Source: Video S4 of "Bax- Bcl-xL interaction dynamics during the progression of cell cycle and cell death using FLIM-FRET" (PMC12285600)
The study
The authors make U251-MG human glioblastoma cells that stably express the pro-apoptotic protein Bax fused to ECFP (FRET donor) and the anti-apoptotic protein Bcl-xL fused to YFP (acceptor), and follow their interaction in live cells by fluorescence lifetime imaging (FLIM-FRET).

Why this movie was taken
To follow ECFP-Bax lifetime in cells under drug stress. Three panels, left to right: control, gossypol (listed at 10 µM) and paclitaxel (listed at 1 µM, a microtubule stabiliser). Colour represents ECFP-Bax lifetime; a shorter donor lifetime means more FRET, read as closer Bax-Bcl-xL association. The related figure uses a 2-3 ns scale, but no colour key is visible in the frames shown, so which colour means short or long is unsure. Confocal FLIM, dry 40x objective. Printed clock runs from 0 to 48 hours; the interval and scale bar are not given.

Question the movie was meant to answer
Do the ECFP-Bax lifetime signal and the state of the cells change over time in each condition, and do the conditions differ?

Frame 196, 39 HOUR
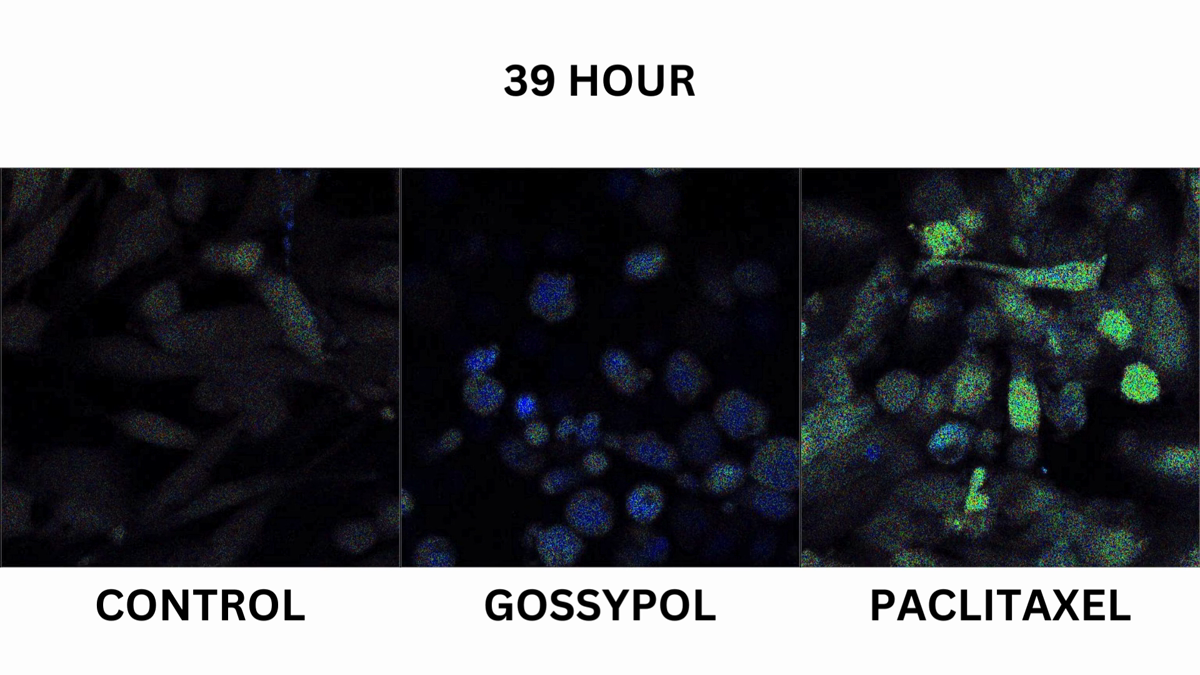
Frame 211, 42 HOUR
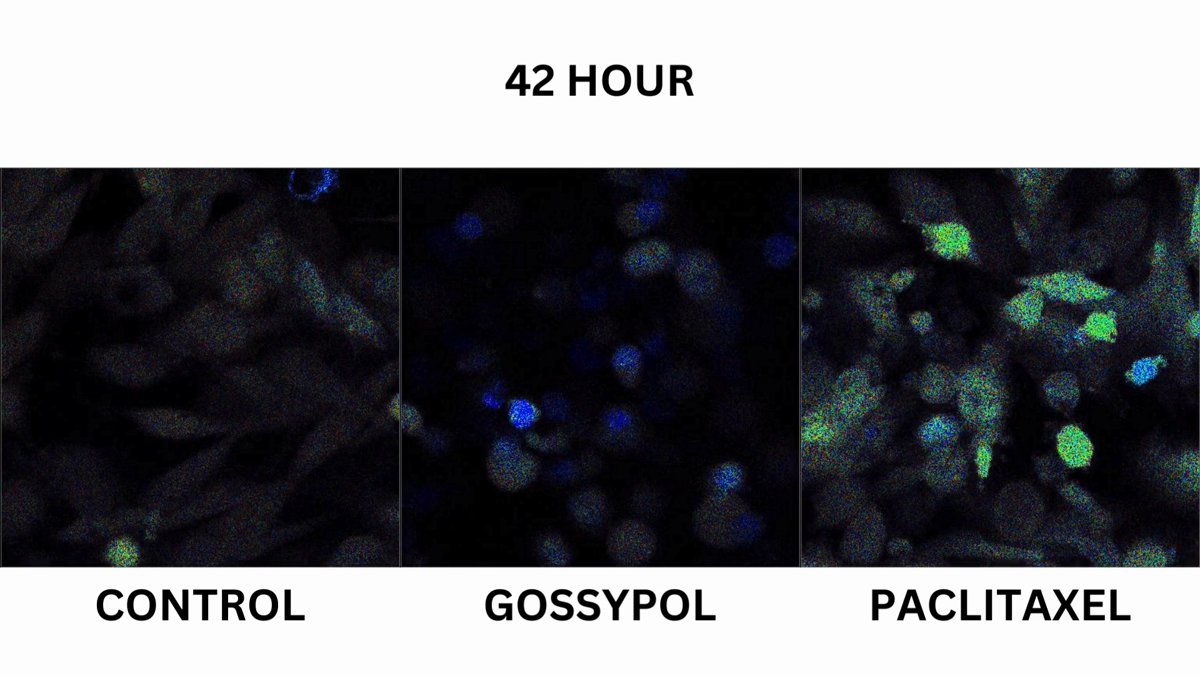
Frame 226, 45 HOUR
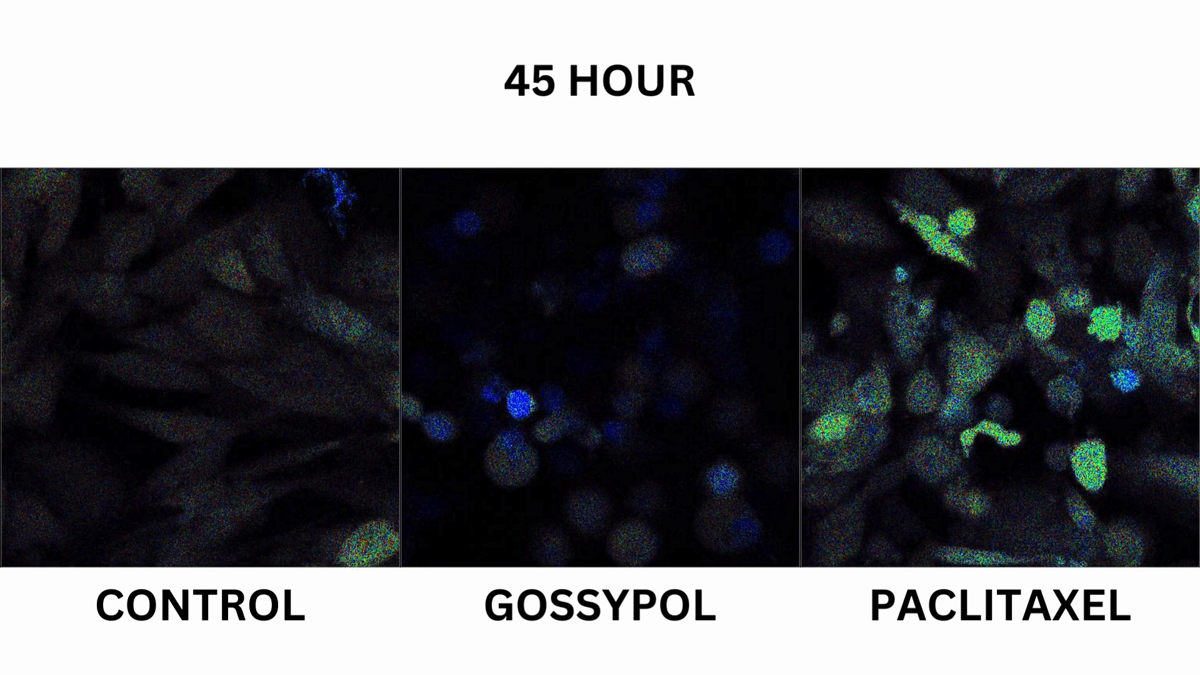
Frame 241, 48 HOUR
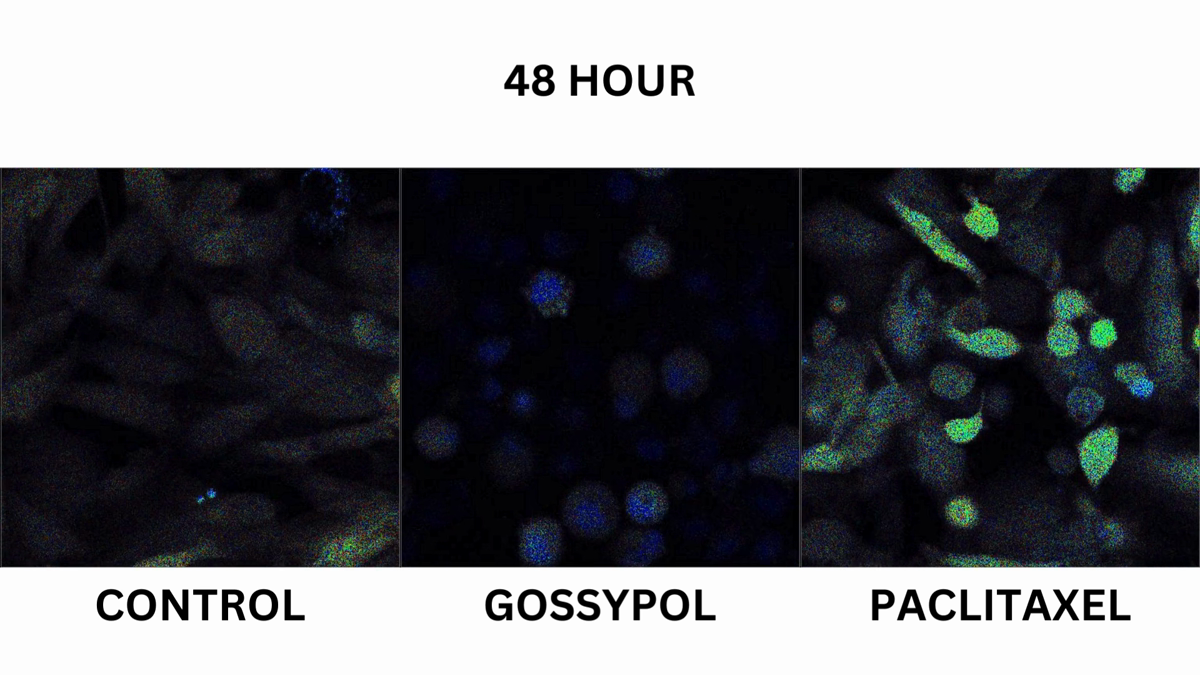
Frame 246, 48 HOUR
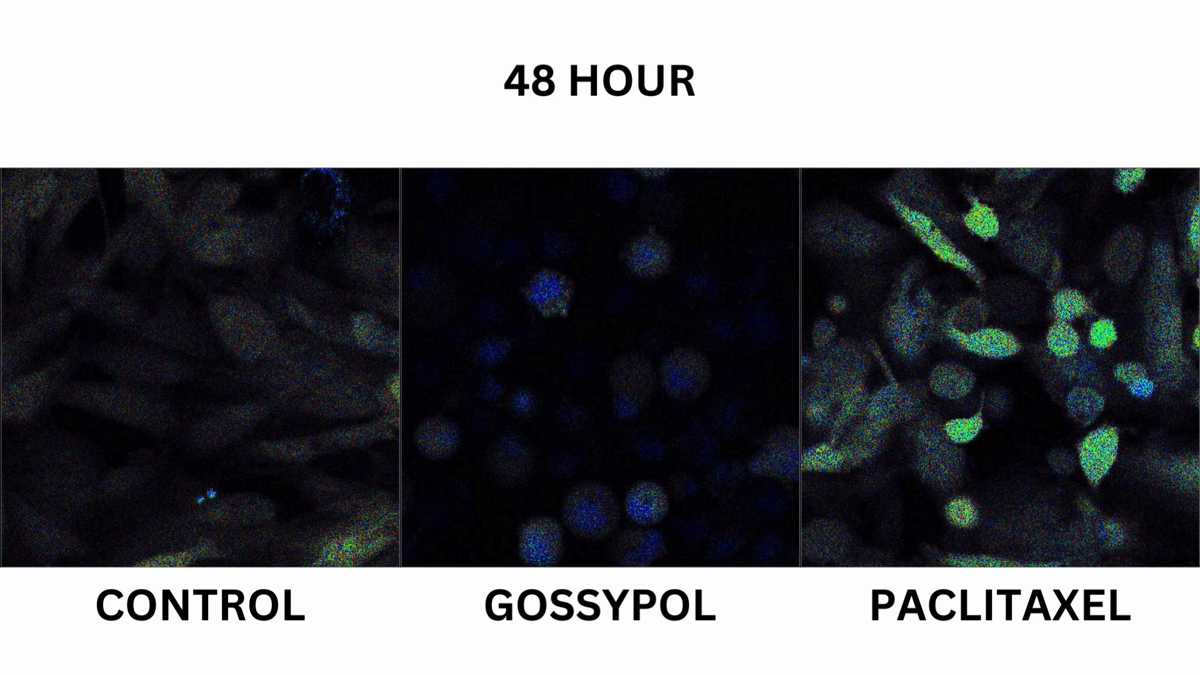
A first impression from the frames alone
A ragged, blebbing-looking paclitaxel cell may recover and re-spread into a long spindle. Seen: at 39 h a bright ragged cell is surrounded by tiny bodies. At 42 h a smooth, spiky-ended compact cell lies in nearly the same place, at 45 h a spindle touching a small sphere, and at 48 h a longer spindle with dark slots beside a separate round body with a tail. Its lifetime stays in the usual paclitaxel range. Known: blebbing can be non-lethal, some cells recover from early apoptosis, and cells that slip out of paclitaxel arrest often have several small nuclei. Inference: this could be recovery from blebbing, or re-spreading after mitotic slippage with the dark slots as excluded nuclei or vacuoles. The sphere may be a dim companion already there at 39 h, a shed fragment or an unequal daughter. Identity rests on position across 3-hour gaps.

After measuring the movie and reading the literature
Ragged drug-treated cell may become a thin spindle
One bright, ragged cell under paclitaxel (1 cell, four images 3 h apart) is followed at nearly the same place by a compact cell and then a thin spindle, but it gains only about a third in area, stays far brighter than its spread neighbours, and nothing in the movie shows that it was dying or had recovered.

Two needed tests cannot be run on this movie: whether the ragged cell was dying (no caspase, annexin or chromatin signal) and whether it is certainly the same cell (one slice every 3 h). Two that could be run, re-spreading and dark slots, came out against the finding.

Paclitaxel locks microtubules and can push a cell into arrest, death or escape without dividing. The question is whether one ragged cell in the paclitaxel field recovered into a spindle.

The shapes are real, in 1 cell and four images. At 39 h it is the only rough compact body among 7 bright ones (form factor 0.55). A smoother cell with points lies 10 px away at 42 h, a spindle touching a sphere at 45 h, a longer spindle at 48 h (length/width 1.1, 1.2, 3.3, 5.4). But area rises only from 826 to 1095 px and brightness stays near 150, against about 40 in flat neighbours: it elongates without flattening. The dark slots are no deeper than the mottling of other bright cells. The 'tiny bodies' are mainly one free spot, a neighbour's tail and a companion.

Nor is the change unusual there. Among linked bright bodies at 33-48 h, 3 of 3 rough compact ones became smoother and 2 of 15 compact steps became elongated; only this one did both.

Is it one cell? For: small steps (9.9, 13.9, 3.3 px), chance match 1.4-5.1%, 87-95% agreement in a proxy test on untreated movies, stable landmarks. Against: only 22 of 33 bodies link at all, at least one link of 14 px is false by colour, and the cell is absent at 36 h. I put continuity at about 0.65 (inference). The sphere is most likely the companion seen at 39 h, though it is missing in the 42 h plane.

My ranking: ordinary shape change of a contracted cell beside an independent one (55%), mistaken identity (30%), re-spreading after slippage (8%), recovery from apoptosis (4%), unequal division (3%). A narrow bright cell may itself be unwell (S1 example).

The paper does not report the event; it says paclitaxel cells survive better, and Annexin V shows 6.92% positive against 2.20% in control. Its Figure 5 was not available. Recovery from blebbing after washout and Bcl-xL-aided slippage in taxol are known. This single unmarked cell adds nothing firm; imaging every 5-10 min with chromatin and caspase reporters would settle it.

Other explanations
1. Mistaken identity or vertical replacement, about 30%. For: 3-h gaps, one slice, plane or field jumps at 15-18 and 27-30 h, ragged cell absent at 36 h, companion missing at 42 h, 11 of 33 bodies unlinked, 1 false link at 14 px. Against: stable landmarks at 39-48 h, low chance-match rate, similar hue and area.
2. Re-spreading after mitotic slippage, about 8%. For: paclitaxel 1 uM and overexpressed Bcl-xL. Against: no evidence of mitosis, slots within mottling, no flattening; no DNA channel, so not testable.
3. Recovery from early apoptosis, about 4%. For: ragged outline, one satellite spot. Against: no death marker, no drug washout described, Annexin V positivity of the co-expressing line in paclitaxel only 6.92% against 2.20% in control.
4. Unequal division at 42-45 h, about 3%. For: one body becomes two touching ones. Against: companion present at 39 h; summed signal rises 171k, 239k, 299k (single slice).
Cutting across these: the spindle may be a shrinking, dying cell. For: S1 shows a shrunken bright tailed body becoming a spotty ball. Against: no fragmentation by 48 h, when the movie ends.

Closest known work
Nearest opened: PMC6170572 (passages), review of anastasis: cells recover after blebbing, shrinkage and caspase activation once the stimulus is removed. Same: blebbed shape to recovered shape. Differs: dense imaging, death markers, washout; none here. What is left as new: nothing firm, only one unmarked cell that may have changed shape with drug apparently still present.
PMC5008013 (opened, passages): Bcl-xL overexpression shifts taxol-treated RKO cells to 94% slippage, only 6% of those dying later. Same: taxol and excess Bcl-xL. Differs: cell type, fate profiling, no ragged-to-spindle shape.
PMC7893169 (opened, passages): paclitaxel time-lapse scoring retraction and blebbing as death. Same: drug and blebbing. Differs: blebbing treated as an end point.
PMC9942801 (not opened, abstract): 70-85% survive at caspase-3 doses that kill 15-30%. Differs: direct induction in HeLa.
PMC4807848 (not opened, abstract): rounding stores excess surface in bleb-like protrusions, a non-lethal ragged outline.
PMC3006339 (not opened, abstract): slippage and death compete in arrest.

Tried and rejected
Extra time resolution inside blocks: frames repeat one image. Slots as nuclei or vacuoles: no deeper than mottling. Ring of apoptotic bodies: 12 peaks against 2-6 around other cells, but one clear free spot, the rest mostly tail or companion. Tracing back before 39 h: no match at 36 h. Summed signal as proof against division: weak in one slice. Uniqueness of the shape change: rejected, 3 of 3 rough bodies smoothed and 2 of 15 compact steps elongated. Literature searches for a closer match: none found.

